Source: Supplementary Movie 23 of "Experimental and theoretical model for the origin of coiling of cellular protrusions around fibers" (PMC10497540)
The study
The authors combine a membrane simulation with live 3D imaging to ask how the leading edge of a cell protrusion moves on suspended fibres of different diameter and cross-section.

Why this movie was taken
It belongs to a group (Movies 19-23) showing ruffles at the leading edges of C2C12 mouse myoblasts on fibronectin-coated polystyrene fibres, either round (200, 1500 or 3000 nm) or flattened into ribbons (about 600 by 50 nm). Which fibre is used here is not stated. Cells express a GFP actin label, presumably the grey signal; the fibre coating is rhodamine fibronectin, with no separate colour visible here. Imaging was dual-view light-sheet microscopy (diSPIM), two views fused and shown as projections; this one is probably seen along the fibre axis. Coloured dots (blue, magenta, green, red) are not explained; they are probably manually tracked ruffle positions, not fluorescence. There are 120 frames; the paper gives intervals of 1.5, 2.5 or 3.5 s, but not which applies. No clock or scale bar is visible.

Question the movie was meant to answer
How do the ruffles at the edge of the protrusion move relative to the fibre over time, and do they keep a direction?

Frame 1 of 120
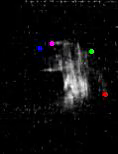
A C2C12 myoblast is gripping a suspended, fibronectin-coated fibre, and we are looking at the actin in one of its protrusions. Integrins hold the membrane to fibronectin, while at the free edge Rac and the Arp2/3 complex normally drive branched actin assembly that pushes membrane outward. Where a pushed-out sheet fails to adhere, it lifts into a ruffle, which can travel along the edge before actin turnover and membrane tension collapse it. A fibre offers adhesion only around a narrow curved surface, so the edge must wrap it, and ruffles may swing around it. The experiment asks whether they keep one direction.

At the start, the protrusion is already actin-rich and active. GFP-actin is concentrated in a dense, streaked core, probably bundled or folded cortex, although projection could exaggerate the streaks. From it the cell extends a thin, straight, tapering process to one side, which could be a filopodium or a ruffle seen edge-on, and a fainter arm from its far end. Weak, ragged signal flanks the opposite side. The four presumed tracking marks lie beyond the core on both sides, mostly over little detectable actin, consistent with thin ruffle tips. A single frame cannot show direction. The fibre carries no separate signal; an actin-free bay between the core and the thin process, with faint specks along its opposite margin, is one place it could lie.

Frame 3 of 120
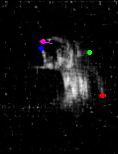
The myoblast is actively reshaping the free membrane on one side of its protrusion. The far arm lengthens and bows outward, its tracked tip advancing away from the core. A second actin-rich strut rises from the thin process, and the process's base brightens. By frame 2 a faint web joins strut and process, so this is probably a folded sheet rather than a lone filopodium, as the first note allowed.

The strut appears within a single interval, a few seconds at most. Arp2/3-driven assembly probably feeds these edges, but a sheet already present could also have swung edge-on, stacking its actin along the line of sight. The arm and strut tips now lie close together across an actin-poor gap; whether they curl around the fibre cannot be told.

The dense core persists, probably as a more stable anchor, while its upper end loosens into lobes. On the opposite flank the tracked tips barely move, so ruffling is locally controlled, and two steps cannot establish a lasting direction.

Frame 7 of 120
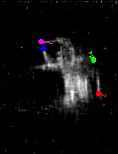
The myoblast's more active ruffling has shifted to the flank that was quiet earlier. There, the lower tip draws steadily in toward the core while the faint membrane behind it resolves into a narrow, bright actin strand. A flap folding inward and turning edge-on would do this, though actin assembly or bundling could add to it. The neighbouring upper tip moves toward the lower one, snaps back once, then advances again, so it is probably a flickering edge, or one hard to track, rather than a smoothly travelling wave.

On the other flank, the arm and strut tips have nearly stalled. The strut leans slightly coreward, and actin fills the angle between it and the thicker process, supporting the folded-sheet reading. The lobes beyond the core keep rearranging, whereas the streaked core holds its place, as expected of an anchor.

Neighbouring edges thus move independently over these few seconds, with no shared rotation evident yet.

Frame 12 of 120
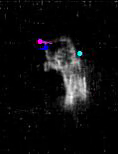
The myoblast is dismantling some edge extensions while keeping others. On the strut side, the thin tapering process shortens to a blunt, actin-rich stub within about two intervals. Membrane tension and actin turnover probably pull it back, though rotation of a folded sheet could also foreshorten it. Actin fills in between stub, strut and core, again favouring a continuous sheet, and the strut tip draws slightly coreward while the arm's tip hardly moves.

On the opposite flank, the narrow actin strand fades from its core-facing end and is gone by the current frame. Its tracked tip wandered away and back before the track ended, so the inward folding described earlier did not continue. Filament disassembly or the sheet turning face-on would both dim it. The neighbouring upper track also ends, and a new one starts close against the lobes, probably marking a new ruffle rather than a jump by the old one.

The core persists. Ruffles here are short-lived and replaced locally, still without a shared direction.

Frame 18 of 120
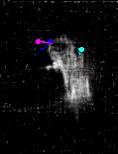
The myoblast re-extends the process it had just shortened. From the blunt stub, a faint spot appears beyond the tip, then a thin, straight actin strand joins it, all within about four intervals. Renewed polymerisation at a persistent site probably drives this, although a folded sheet swinging back edge-on would look similar. So the earlier dismantling was temporary. Actin then concentrates into a bright node where process and strut meet, probably by folding or local assembly.

The strut's tracked tip keeps moving, first slowly, then along a clearer path coreward and outward, while the arm's tip barely shifts. The strut thus sweeps past a nearly stationary neighbour, the most sustained directional motion so far. Across the lobes, the new ruffle's tip rises outward for about three intervals and then stalls, with faint strands beneath it.

The core persists, but its far streak drifts slightly away from the strut side, so the anchor is not rigid. One sweeping edge does not yet show shared rotation around the fibre.

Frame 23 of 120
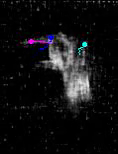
The myoblast is pushing several free edges outward at once, so they spread apart. The arm's tip, long nearly still, sets off sideways away from the protrusion after the first interval or so. The strut's tip moves outward, then stalls. Across the lobes, the ruffle that had stalled resumes its outward climb, with one abrupt sideways step that could be a new crest or a tracking jump. Locally triggered bursts of branched actin assembly probably drive these separate starts and stops, although sheets swinging through the projection could contribute.

The bright node at the strut's base loosens into a broader, more even patch, and the process beside it frays, then shows a thin strand with fainter actin below. This fits a fold opening out, or actin redistributing within one sheet. The dense core holds its place.

Arm and ruffle tips diverge on opposite flanks, while strut and ruffle both move outward. That favours radial extension over shared circulation around the fibre, although the arm itself has kept its earlier direction.

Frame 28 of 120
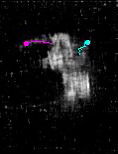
The myoblast is closing one fold while still extending its outer edges. The strut's tip turns toward the lobes and advances in small steps until its track ends after frame 26. Actin then fills in where strut and lobes meet, leaving an arch around a narrowing actin-poor gap. A ruffle folding back and merging into the cell surface would do this, though overlapping sheets could look the same in projection.

Below it, the thin process shortens again within about two intervals, to a short, broad actin patch. This second shortening at the same site fits repeated extension and withdrawal, or a sheet swinging in and out of edge-on view.

The arm's tip creeps on away from the protrusion, bending slightly back alongside it. On the opposite flank, the ruffle's tip hovers for four intervals, then steps outward, while the strand beneath it blurs into faint, diffuse actin.

The arm thus keeps its direction while its neighbouring strut goes the opposite way, further evidence against shared circulation. The core holds.

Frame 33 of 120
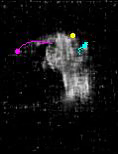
The myoblast is sweeping its arm in a curve while consolidating the membrane behind it. The arm's tip creeps for about three intervals, then takes longer steps away from the protrusion and back alongside it. Faint actin broadens along the arm's inner part. A ruffle widening into a bent sheet would look like this, probably fed by branched assembly at its edge, although passive swinging could add to the motion. The path bends over the actin-free bay beside the core, where the fibre may lie, so it could also be wrapping, but no fibre marker confirms this.

Across the lobes, the ruffle's tip stops advancing and jitters slightly coreward, so its outward push has ended for now. A new track begins at the lobes' outer edge, probably marking another ruffle.

The arch's gap fills and actin evens out, supporting a closing fold, while the short process thins to a faint remnant. The core persists, though its far streak dims. The arm keeps its direction and bends further, but its neighbours do not follow in a common rotation.

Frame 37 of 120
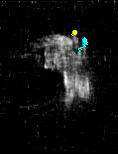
The myoblast's long arm reaches its limit while the membrane behind it consolidates. The arm's tip keeps curving outward and back alongside the protrusion until frame 35, when a thin actin strand lies behind it. It then steps slightly back, and by the current frame its track has ended and the strand has faded to traces. Filament disassembly and retraction could explain this, although the sheet turning face-on would also dim it. The arm's broad inner part remains, so the loss is mainly distal.

Nearby, the remnant of the short process draws into the sheet's margin as a bright corner, which fits membrane being taken up into one continuous sheet.

Across the lobes, the older ruffle resumes its outward push in two jumps, then drops partway back. The newer one creeps outward above a faint actin column, probably a fresh fold. The core persists, though a darker seam now parts its streaks.

The arm thus held one direction for many intervals before ending, while the other ruffles mainly pulsed in and out.

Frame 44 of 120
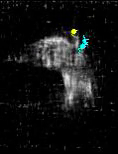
The myoblast reworks its consolidated sheet, opening and refilling a pocket behind the arm-side margin. Actin first thins inside that margin, leaving a bright rim around a dim hollow. By the current frame, fine streaks fill it, the sharp rim breaks up and faint actin spreads outward toward the arm. A fold opening and flattening into a broader sheet could do this, probably with new branched assembly, although overlapping sheets shifting in projection could look similar.

The distal arm strand, nearly lost earlier, returns as a thin straight line by frame 41, then fragments into patches. Its earlier loss was thus partly reversible, through regrowth or the sheet swinging back edge-on.

Across the lobes, the older ruffle's tip steps outward, falls back, flicks sideways, then drops coreward. The newer ruffle's tip hovers above its persistent actin column. Neither circulates around the protrusion.

The core's near edge stays fixed, but actin between its two edges thins by about a fifth and the far streak splays outward. The core is probably spreading away from a stable near side rather than simply splitting along its dark seam.

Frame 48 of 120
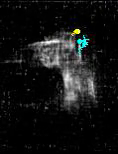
The myoblast tightens the outer margin of its consolidated sheet into a straight, actin-rich edge. The rounded rim flattens from frame 45, and by frame 47 actin forms a thin bright line tapering toward the arm. A fold pulled taut or turned edge-on would do this, though actin bundling along the edge could add to it. From frame 46, faint membrane shows beyond this line, so it may be a crease within the sheet rather than its true limit.

Actin also fills the notch between lobes and newer ruffle, probably joining them, although overlap could look the same. The older ruffle's tip regains its lost outward position, holds, then steps sideways toward the lobes. The newer tip barely shifts the other way, so the two converge rather than circulate together.

The distal arm realigns into a thin strand, but actin linking it to the sheet fades, probably because the membrane between is thin or face-on. The core goes on widening from its far side: the far streak sharpens around frame 46 and shifts outward while the near edge stays put, as an edge bundle would if the cortex spread or turned beneath it.

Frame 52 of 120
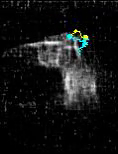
The myoblast sweeps one ruffle sideways while its neighbour moves the opposite way. The older ruffle's tip edges outward, then from frame 50 travels across the lobes toward the arm side. The newer ruffle's tip drops coreward and shifts away from the arm, so the two converging tips have now passed each other. The actin strand beneath them, upright until frame 49, leans the same way as the older tip, so this is probably real bending or swinging of a fold. The crossing could still partly reflect two sheets overlapping in projection, or swapped track identities.

A dark gap now clearly parts this strand from the lobes, so the filled notch noted earlier was not a lasting join.

On the arm side, the taut actin edge lengthens toward the arm, and faint actin bridges to it again as the separate distal strand breaks up. Renewed edge assembly or a sheet turning edge-on could explain this. The core persists, its streaks blending at the far side. Opposite paths argue against shared circulation.

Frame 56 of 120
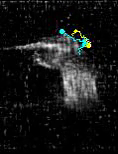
The myoblast spreads its free edge in opposite directions while pulling the arm-side sheet into two separate lips. The older ruffle's tip steps quickly outward and toward the arm, then nearly stalls from frame 54, with faint membrane doming beneath it. The newer ruffle's tip keeps dropping coreward and away from the arm, so the two diverge with persistent but opposite headings. That again argues against shared circulation, although the older ruffle now follows the same sense as the arm's earlier sweep.

On the arm side, scattered distal actin becomes one continuous taper lengthening from the taut edge, while the sheet's opposite margin narrows into a bright slanting strand. Actin between them thins near the free end, so a fold is probably opening, with edge assembly or bundling strengthening both rims; rotation toward edge-on could also sharpen them.

The leaning strand beneath the ruffles blurs into diffuse actin, so that fold is probably flattening or disassembling. The core holds, its near streak evening out.

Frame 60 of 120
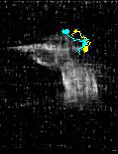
The myoblast is drawing the two arm-side lips into a cup-like loop while its outer ruffles lose their headings. By frame 58 the slanting lip sharpens and curves up to meet the taper near its free end, leaving an actin-poor hollow. In frame 59 a strand crosses the hollow's inner side, and it remains, fainter, in the current frame. The lips are therefore probably rims of one curled sheet rather than separate edges, as the last note suggested. Curled ruffles can close into macropinocytic cups, but no vesicle is seen, and overlapping sheets could mimic a loop.

The taut edge dims at its lobe-side end, probably as filaments disassemble or the sheet turns face-on. Faint membrane still domes beyond it.

The older ruffle's tip hovers, then creeps back away from the arm. The newer tip jumps coreward and toward the arm by frame 57, rebounds, then drops partway again. Stalling and reversal fit local pulsing better than sustained circulation. The core holds.

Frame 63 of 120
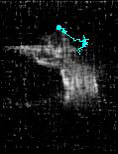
The myoblast is collapsing its cup-like loop into a thicker, layered fold while the older ruffle regains its heading. Through frame 61 a rim still encloses the actin-poor hollow, but actin spreads into it in frame 62. By the current frame only a narrow dark slit remains above a thickened lower lip, with a brighter patch at the slit's core-facing end. The two lips pressing together or lying over each other would do this, probably with local branched assembly. Tilting of the sheet could also narrow the hollow, and no separate vesicle appears, so macropinocytic closure is unsupported.

The older ruffle's tip holds until frame 61, then steps outward and next toward the arm. Its earlier backward creep was therefore a pause, not a lasting reversal. Faint membrane still domes beneath it. The newer ruffle's track ends after frame 61, leaving only diffuse actin nearby, which fits a ruffle collapsing or becoming untraceable.

One ruffle thus keeps its heading with interruptions, without a partner to show shared circulation. The core holds.

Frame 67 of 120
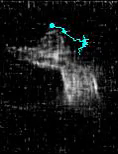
The myoblast is building up its outer ruffle while the collapsed loop merges into one broad, wedge-shaped sheet. Beneath the tracked tip, the faint dome gains strands in frames 64 and 65. By frame 66 an arched rim surrounds an actin-poor interior, and a thin cap now lies just under the tip. Branched assembly along a rising, curved edge probably does this, although a sheet turning edge-on would also brighten its rim. The tip moves toward the arm and slightly outward, fastest into frame 65, slips back briefly, then advances again, so its heading persists.

The slit between the arm-side lips breaks into mottled gaps, then fills by frame 66. The upper taut edge loses its sharp line as the lower rim straightens, consistent with filaments redistributing through a flattening fold, or with tilt. No vesicle appears.

The core stays anchored, its far streak sharpening. One ruffle holding direction still cannot reveal shared circulation.

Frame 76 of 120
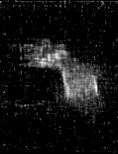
The myoblast is collapsing its outer ruffle back into the cell body and drawing in the tapered arm-side sheet. The tracked tip holds through frame 70 while the dome beneath it narrows to a peak. The tip then begins to slip coreward and, between frames 71 and 73, drops sharply as the peak sinks into a low, rounded margin. After a slow build-up, such a quick fall fits loss of actin support under membrane tension, probably because the ruffle never adhered to the fibre, although a sheet tilting out of view could also shorten it. The tip steps toward the arm before its track ends by frame 76, so its sideways heading outlasts its height.

The arm-side taper shortens to a blunt edge, its straight lower rim breaking up, while actin gathers in bright patches near the lobes. Retracting membrane folding onto itself would concentrate actin there, though local assembly could add to it.

The core's two edge streaks stay in place, consistent with anchorage. No tracked ruffle remains, so shared circulation cannot be tested now.

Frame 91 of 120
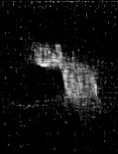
The myoblast keeps withdrawing its arm-side sheet, compacting it into a short, blunt block beside the core. The free end draws in gradually across the interval. Two thin strands lie nearly parallel inside the sheet by frame 79, then blur and merge, while actin concentrates along the lower rim and shrinks to a short, curved, bright edge. Membrane folding up as it retracts would pack actin there, probably helped by myosin contraction or membrane tension; tilting of the sheet could also shorten it.

The sheet is not simply dying back. A small actin knob appears at its outer margin by frame 89 and stands as a short column joined to the lobes by the current frame, probably a new ruffle or fold fed by local assembly. It rises outward, with no sideways heading yet.

The core stays in place, but both edge streaks soften from about frame 86, so its edge bundles probably loosen or turn while the anchor holds. With no tracked tips, shared circulation remains untested.

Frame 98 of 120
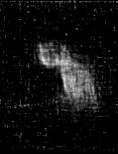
The myoblast is thinning its new ruffle while drawing the arm-side sheet further toward the core. The short actin column narrows to a fine strand by frame 93, gains no clear height, and dissolves into diffuse actin by the current frame. A fold turning edge-on and then flattening, or losing filaments, would do this. Its base shifts gradually away from the arm across the lobes, opposite to the older ruffle's last heading. The sheet's free end moves the same way, so retraction may be carrying the column rather than the ruffle travelling by itself.

Actin along the sheet's lower rim shifts toward the free corner by frame 96, and in the current frame a bright rim also runs up the free side around a dimmer interior. This probably reflects the retracting margin curling up, with local assembly or tilt possible.

The core's near edge holds, but its far edge draws in slightly as the far streak blurs further, so that side is less firmly fixed. With no tracked tips, the column's drift does not show circulation around the fibre.

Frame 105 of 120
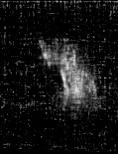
The myoblast is unrolling the curled margin of its arm-side sheet while gathering actin in the core and along its near edge. The curved rim straightens within an interval or two, then becomes a slanting edge. Its lower corner draws coreward and its outer corner stays put, so retraction is uneven. By frame 103 the rim breaks into patches, and actin linking it to the lobes dims by the current frame. The core brightens over the same intervals, so overall bleaching does not explain this; filament disassembly, movement of actin out of the sheet, or the sheet turning face-on could.

The core's near streak sharpens into a narrow line by frame 101 and persists, reversing its earlier softening. Bundling, perhaps under myosin tension, or a cortical fold turning edge-on would do this. The far streak grows patchy.

The lobes widen away from the arm, and an upright strand stands at that margin from frame 104, probably a new fold. This continues the earlier drift, but without tracked tips it does not establish circulation around the fibre.

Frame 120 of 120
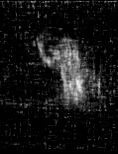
The myoblast is curling its arm-side sheet again while its core redistributes actin. The slanting rim persists and its outer corner edges slightly away from the core. Actin linking rim to lobes forms a cross-band by frame 110 and a thin strand in frame 115, then clears near the outer end. By the current frame the rim hooks around an actin-poor hollow, with a bright bend at its lower corner. Retraction has thus given way to refolding, probably with local assembly, though tilt could contribute.

At the lobes, the upright strand fades and returns, then blends into a broader margin, as a fold moving in and out of edge-on view would. The core's near streak fades along its lower part from about frame 110, and its upper part weakens, then sharpens again by frame 116, while actin gathers deeper inside. The far streak drifts outward across dimming actin, so that edge is less firmly anchored than the near one.

Across the movie, individual ruffles held headings for many intervals, but neighbours often opposed them. Local pulsing is better supported than shared circulation. Motion relative to the fibre, unlabelled and perhaps lying in the bay beside the core, remains unresolved.

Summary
The C2C12 myoblast's protrusion combines a persistent actin-rich core with a free margin that keeps rebuilding. Adhesion to fibronectin probably holds the core, while branched actin assembly pushes out sheets that fold, sweep and collapse where they fail to adhere. These mechanisms are known from other cells and are not measured here.

In frames 1–28 the myoblast extended an arm, a strut and a thin process that repeatedly shortened and regrew. The arm curved away from the protrusion until about frame 35. The arm-side membrane then consolidated, tightened into an actin-rich edge by frame 48, curled into a cup-like loop by frame 60 and flattened into a wedge by frame 67. An outer ruffle meanwhile crossed the lobes, then collapsed in frames 71–73. Afterwards the sheet mainly retracted to about frame 98, then refolded and hooked around a hollow by frame 120. The core's near edge stayed almost fixed throughout, while its far edge moved out and in.

At 1.5–3.5 s per frame, the movie lasts about 3–7 minutes. Sheets turning edge-on could mimic some of these assembly and collapse events.

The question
The movie answers this partly. Individual ruffles can keep a heading, with pauses: the arm's tip from about frames 18 to 35, and the older ruffle from about frames 50 to 67, after wandering in frames 33–48. Both travelled in the same sense across the projection, each through a net 35–65° around the protrusion depending on the centre chosen. Neighbours often opposed them by 15–30°: the strut in frames 12–26, and the newer ruffle in frames 48–56. Other tips mainly pulsed in and out. No tracked tip made a full turn. Persistence therefore belongs to single ruffles, without one shared direction.

Motion relative to the fibre is not settled. A bay beside the core stays almost free of actin in every part of the movie, bordered by the core, the arm-side sheet and a faint, lasting strand. It may be the fibre's cross-section, because in Movie 22 of the same paper the fibre appears as an actin-free hole. If so, the cell half-wraps it and the arm swept over it. The fibre is unlabelled here, there is no scale to match its size, and no tracks remain by frame 76.

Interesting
1. Neighbouring ruffles pass each other (arm and strut by about frame 6; older and newer ruffles by frame 52). In circular dorsal ruffles on disc-shaped fibroblasts, 79% of collisions ended in mutual annihilation (PMC4289068), so these tips may belong to separate sheets at different depths. On suspended fibres, ruffles of other cells spiral around the fibre and condense into strands that swing freely (PMC7374753), which could also let tips pass. Confidence is moderate for the opposing paths and low for the mechanism. Segmenting the 3D volumes with a membrane marker would test it.

2. The thin process shortens and re-extends at one site (frames 12, 18, 28). A lasting adhesion or Rac-active patch could restart assembly there, or one fold may be swinging. Confidence is low to moderate. Imaging paxillin and a Rac biosensor, with brief Arp2/3 inhibition, would separate these.

3. The core widens by about half up to frame 73, almost entirely at its far edge, which then draws back by about frame 100 and moves out again by frame 115. The near edge, facing the actin-free bay, hardly shifts. The near side may be held by adhesion to the fibre while a contractile far bundle slides, or the cell may be rotating. Confidence is fairly high for the asymmetry and low for the cause. Fibre, paxillin and myosin labels, with laser cutting of the bundle, would test it.

